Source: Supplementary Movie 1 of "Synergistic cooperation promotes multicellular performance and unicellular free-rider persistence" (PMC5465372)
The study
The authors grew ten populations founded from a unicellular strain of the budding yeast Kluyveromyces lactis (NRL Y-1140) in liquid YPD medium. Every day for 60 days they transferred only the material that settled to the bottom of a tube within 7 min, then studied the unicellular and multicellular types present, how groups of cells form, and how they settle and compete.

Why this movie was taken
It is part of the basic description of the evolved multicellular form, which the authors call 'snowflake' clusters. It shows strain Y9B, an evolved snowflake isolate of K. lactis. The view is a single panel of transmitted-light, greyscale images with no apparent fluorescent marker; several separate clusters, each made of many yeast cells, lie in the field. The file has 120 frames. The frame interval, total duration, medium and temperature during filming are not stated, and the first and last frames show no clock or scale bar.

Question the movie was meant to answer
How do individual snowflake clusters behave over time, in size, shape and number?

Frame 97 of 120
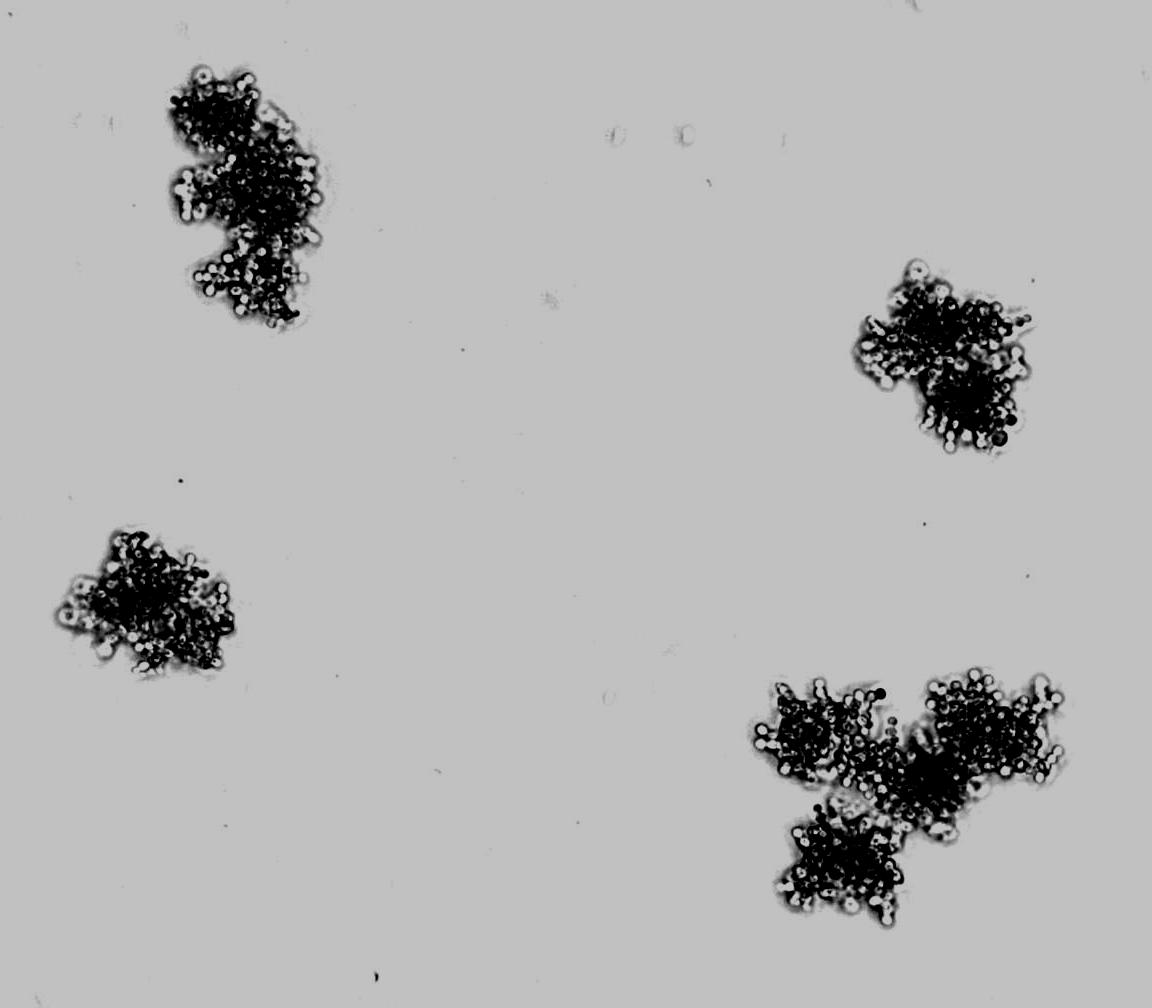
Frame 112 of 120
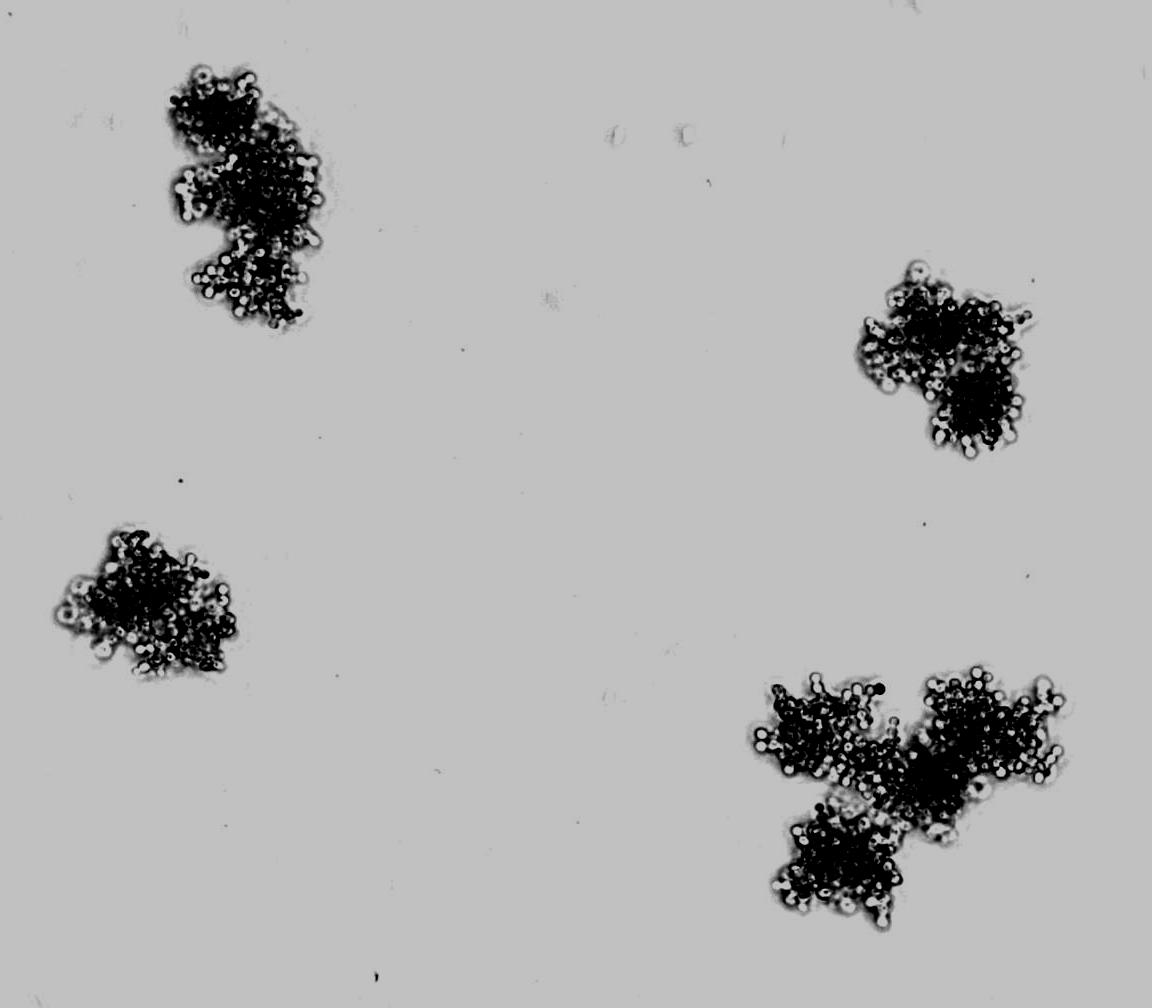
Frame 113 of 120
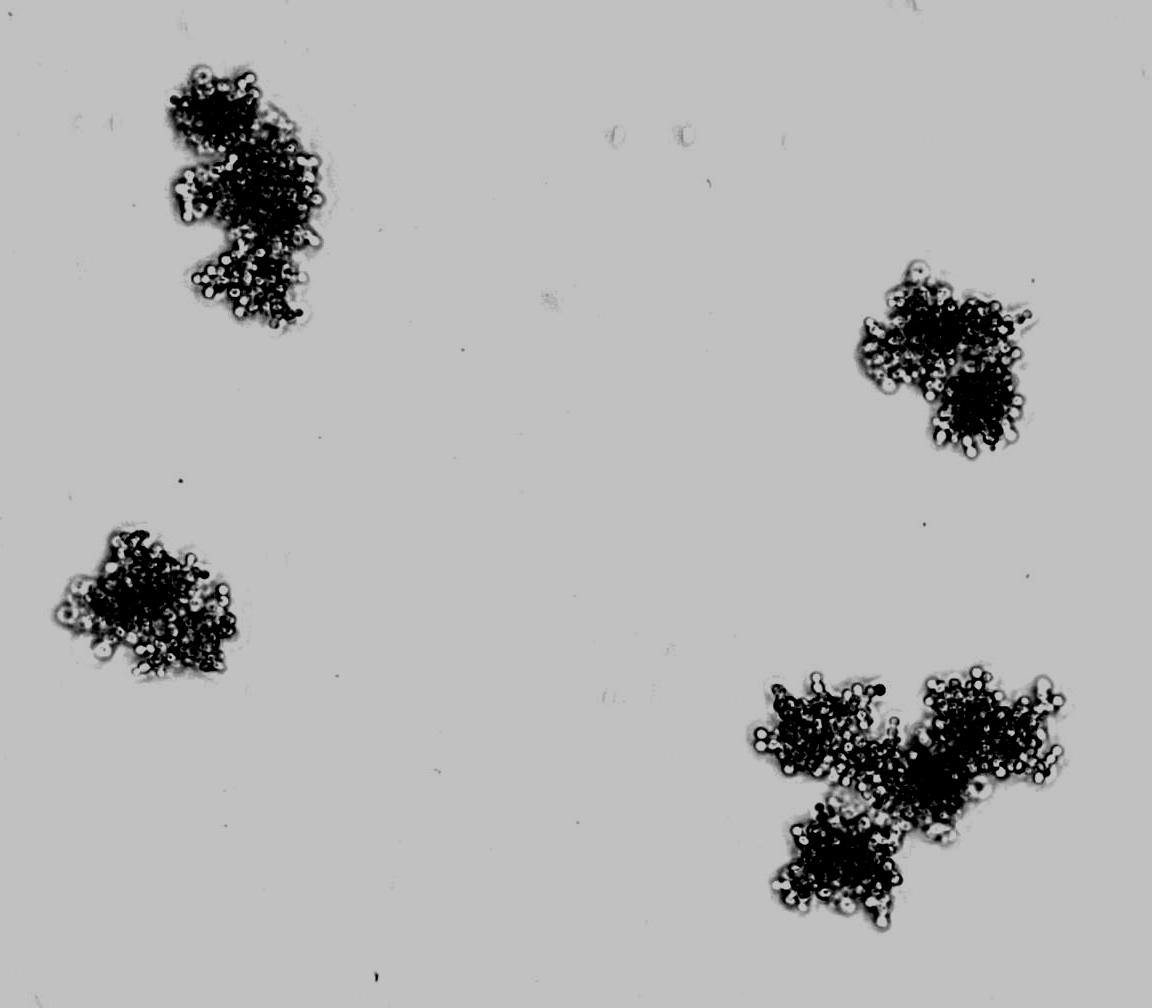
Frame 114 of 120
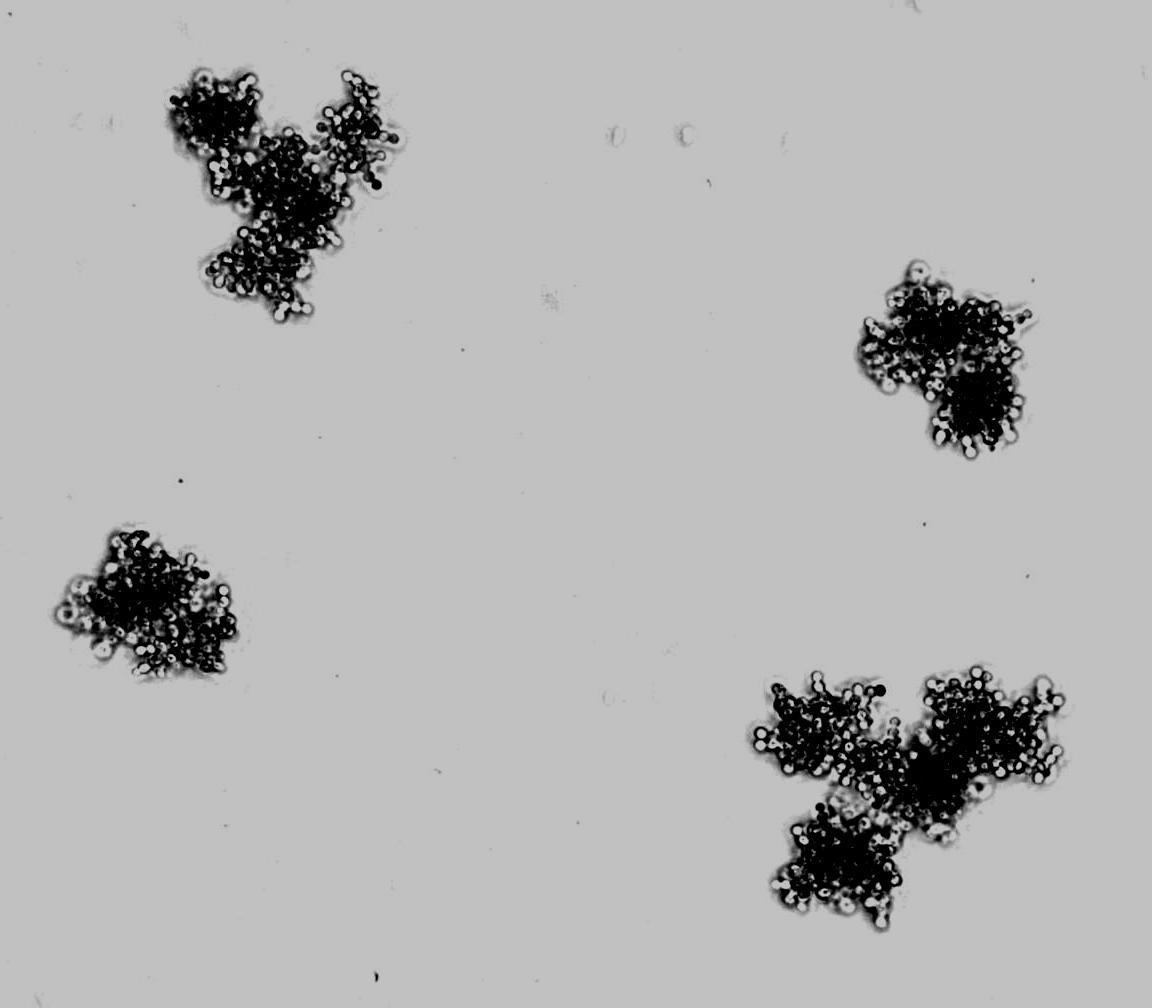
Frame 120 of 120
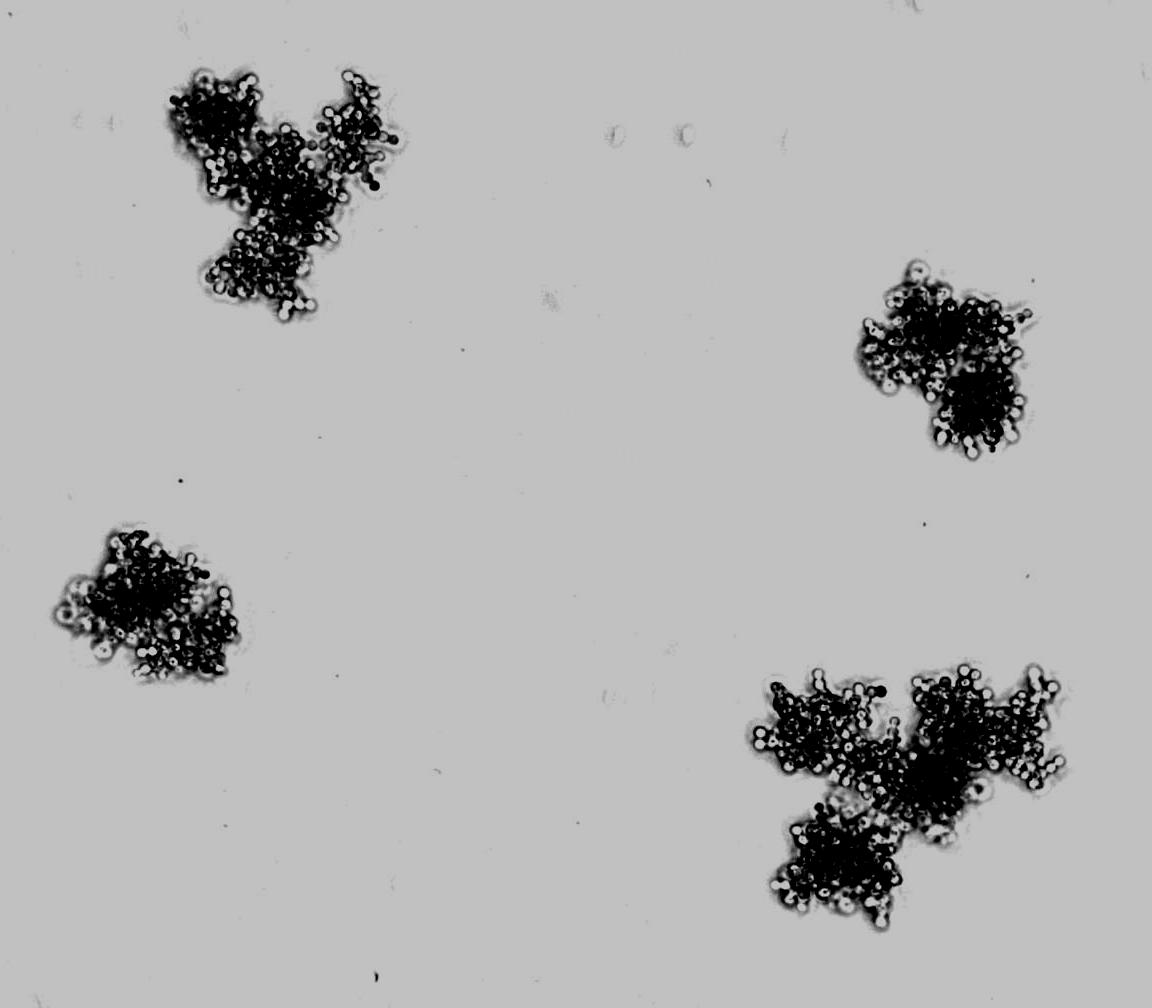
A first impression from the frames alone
Large rearrangements continue after visible growth at the rim has nearly stopped. Seen: from 96 to 113 many rim cells of the largest cluster keep the same arrangement, including a pair at the left tip and a terminal cell at the left lobe's upper right, with little sign of new tip cells. Large moves still occur at about 100, 107, 114 and 116. If budding is slow everywhere, growth alone does not easily explain the timing. Inference: stored strain may be released by slow weakening of mother-daughter junctions, by creep of jammed branches or by gravity-driven toppling. Hidden budding in the core remains possible.

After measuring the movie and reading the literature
Yeast clusters still snap while growing slowly
Late in this film four yeast clusters grow at about a third of their earlier rate, yet five sudden shifts still occur in three of them; such shifts have become rarer too, so slow growth could still explain them, but the film cannot prove it.

The deciding experiment, counting divisions in the core or stopping growth and watching for later breaks, cannot be done with this movie, so the cause stays untested. What can be asked is whether sudden moves outlast growth.

Snowflake yeast are trees of cells joined at bud scars. Added cells crowd the branches until something bends, slips or breaks. In frames 97-120 five sudden moves occur in three of four clusters. Only one, in the upper-left cluster at 114, is very large: a branch swings sideways within one frame, bringing previously hidden or blurred cells into focus. Specks on the field stay within about 0.1 px, so the stage did not move.

Growth has slowed. Between events, projected area rises by about 6.8e-3 ln units per frame up to frame 80 and about 2.0e-3 after 96. Rim arrangements in the two named clusters persist. But the rim is not at rest: the upper-left cluster drifts steadily by a median 0.78 px over 17 frames before jumping 9.8 px, and one tip of the largest cluster moves about 6 px.

Sudden moves have become rarer as well: 37 runs before frame 81 and 5 after 96, about 0.45 of the early frequency per frame, while growth is about 0.3. At twelve combinations of cut-offs, events per unit growth never differ significantly between early and late. At the strictest cut, events drop from 25 to 1. The claim that growth cannot explain the timing is therefore not supported.

Two results count against the growth reading. Cluster by cluster, late growth does not predict late moves: the lower-left cluster grows fastest and has none, while the largest cluster, whose late growth cannot be told from zero, moves at 116. And at the 15% cut events per unit growth lean upward. With five events, equality is not proven. Junction weakening, slip of jammed branches or toppling may contribute; gravity may have guided the out-of-plane fall at 114 (inference).

The source paper says only that larger clusters fractured during growth; Figure 1 and the supplement plot no timing. The nearest opened work, PMC8860445, treats fracture as a weakest-link event tied to new cells, and PMC4309424 attributes release to growth-driven tension. What is left is a small count from one K. lactis movie: a slow-growth example of a known process. The frame interval is unstated, so no real-time rates follow, and no other movie of the paper films growth (a check and captions).

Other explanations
1. Delayed fracture: stored strain released by slow junction weakening. For: LR moves at 116 with growth indistinguishable from zero; events per growth nominally higher late. Against: that excess is not significant (p 0.39-1.00 for 97-120) and very large moves fall from 25 to 1; no acceleration before 114. Steady creep is also what growth would give, so it does not decide. About 15% as main cause.
2. Slip or creep of jammed branches without growth or bond break. For: UR blocks creep 3.25 px over 89-99 and then jump (2 blocks only); the UL side branch stays linked by thin chains after 114. Against: the UR lobe creeps little (0.54 px, 2 blocks) before its jump at 107; growth could drive the same slip. About 15%.
3. Gravity toppling of an overlying branch. For: at 114 previously hidden or blurred cells come into focus beside UL, so the move is partly out of plane. Against: gravity is constant and does not set the time alone. Plausible for direction in 1 of 5 events; about 7% as sole cause.
4. Stage bump, focus jump or splice. Specks fixed; between-cluster coincidence not above chance (23 pairs against 19.2, p=0.15). About 2%.
5. Cell death cutting junctions: untestable without a marker.

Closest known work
Nearest opened: PMC8860445, a weakest-link model in which each new cell may break a bond, with sequential images of one fragmenting S. cerevisiae snowflake. Same: fracture tied to added cells. Differs: species, and no slow-growth phase or time-dependent breaking in the passages read.
PMC4309424 (opened): propagules released when growth-driven tension exceeds junction strength. Same mechanism, no slow phase in the passages read.
PMC9164275 (opened): review; strain from reproduction suffices to break branched groups.
PMC4168977 (opened): fragmentation by strain or cell death.
PMC13015352 (opened): filament model contrasting breakage at division, at random times and by connection age; theoretical.
PMC11227552 (abstract only): K. lactis snowflakes carry ACE2 or AIM44 mutations; not about fracture timing.
Left as new: only a count in one K. lactis movie, five moves in 96 late cluster-frames at about 0.3 of early growth.

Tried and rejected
- Updating-template tracking made UL rim cells look motionless; rejected because whole-pixel updating hides slow creep, which fixed-reference tracking shows.
- Field-wide trigger: rejected by specks and synchrony.
- Accelerating precursor before 114: not seen, displacement rises almost linearly.
- Excess events per unit growth: not significant at any of 12 cut-off combinations.
- Growth rank predicting which cluster moves late: fails, LL fastest with 0 events.
- Earlier statement that area clearly rises in all four clusters late: narrowed, since LR's event-free growth is within error of zero.
- UR growth in frames 2-40 was already low and noisy, so slowing is not uniform.
- Core division: not measurable. Search for delayed or fatigue fracture in snowflake yeast: nothing relevant.

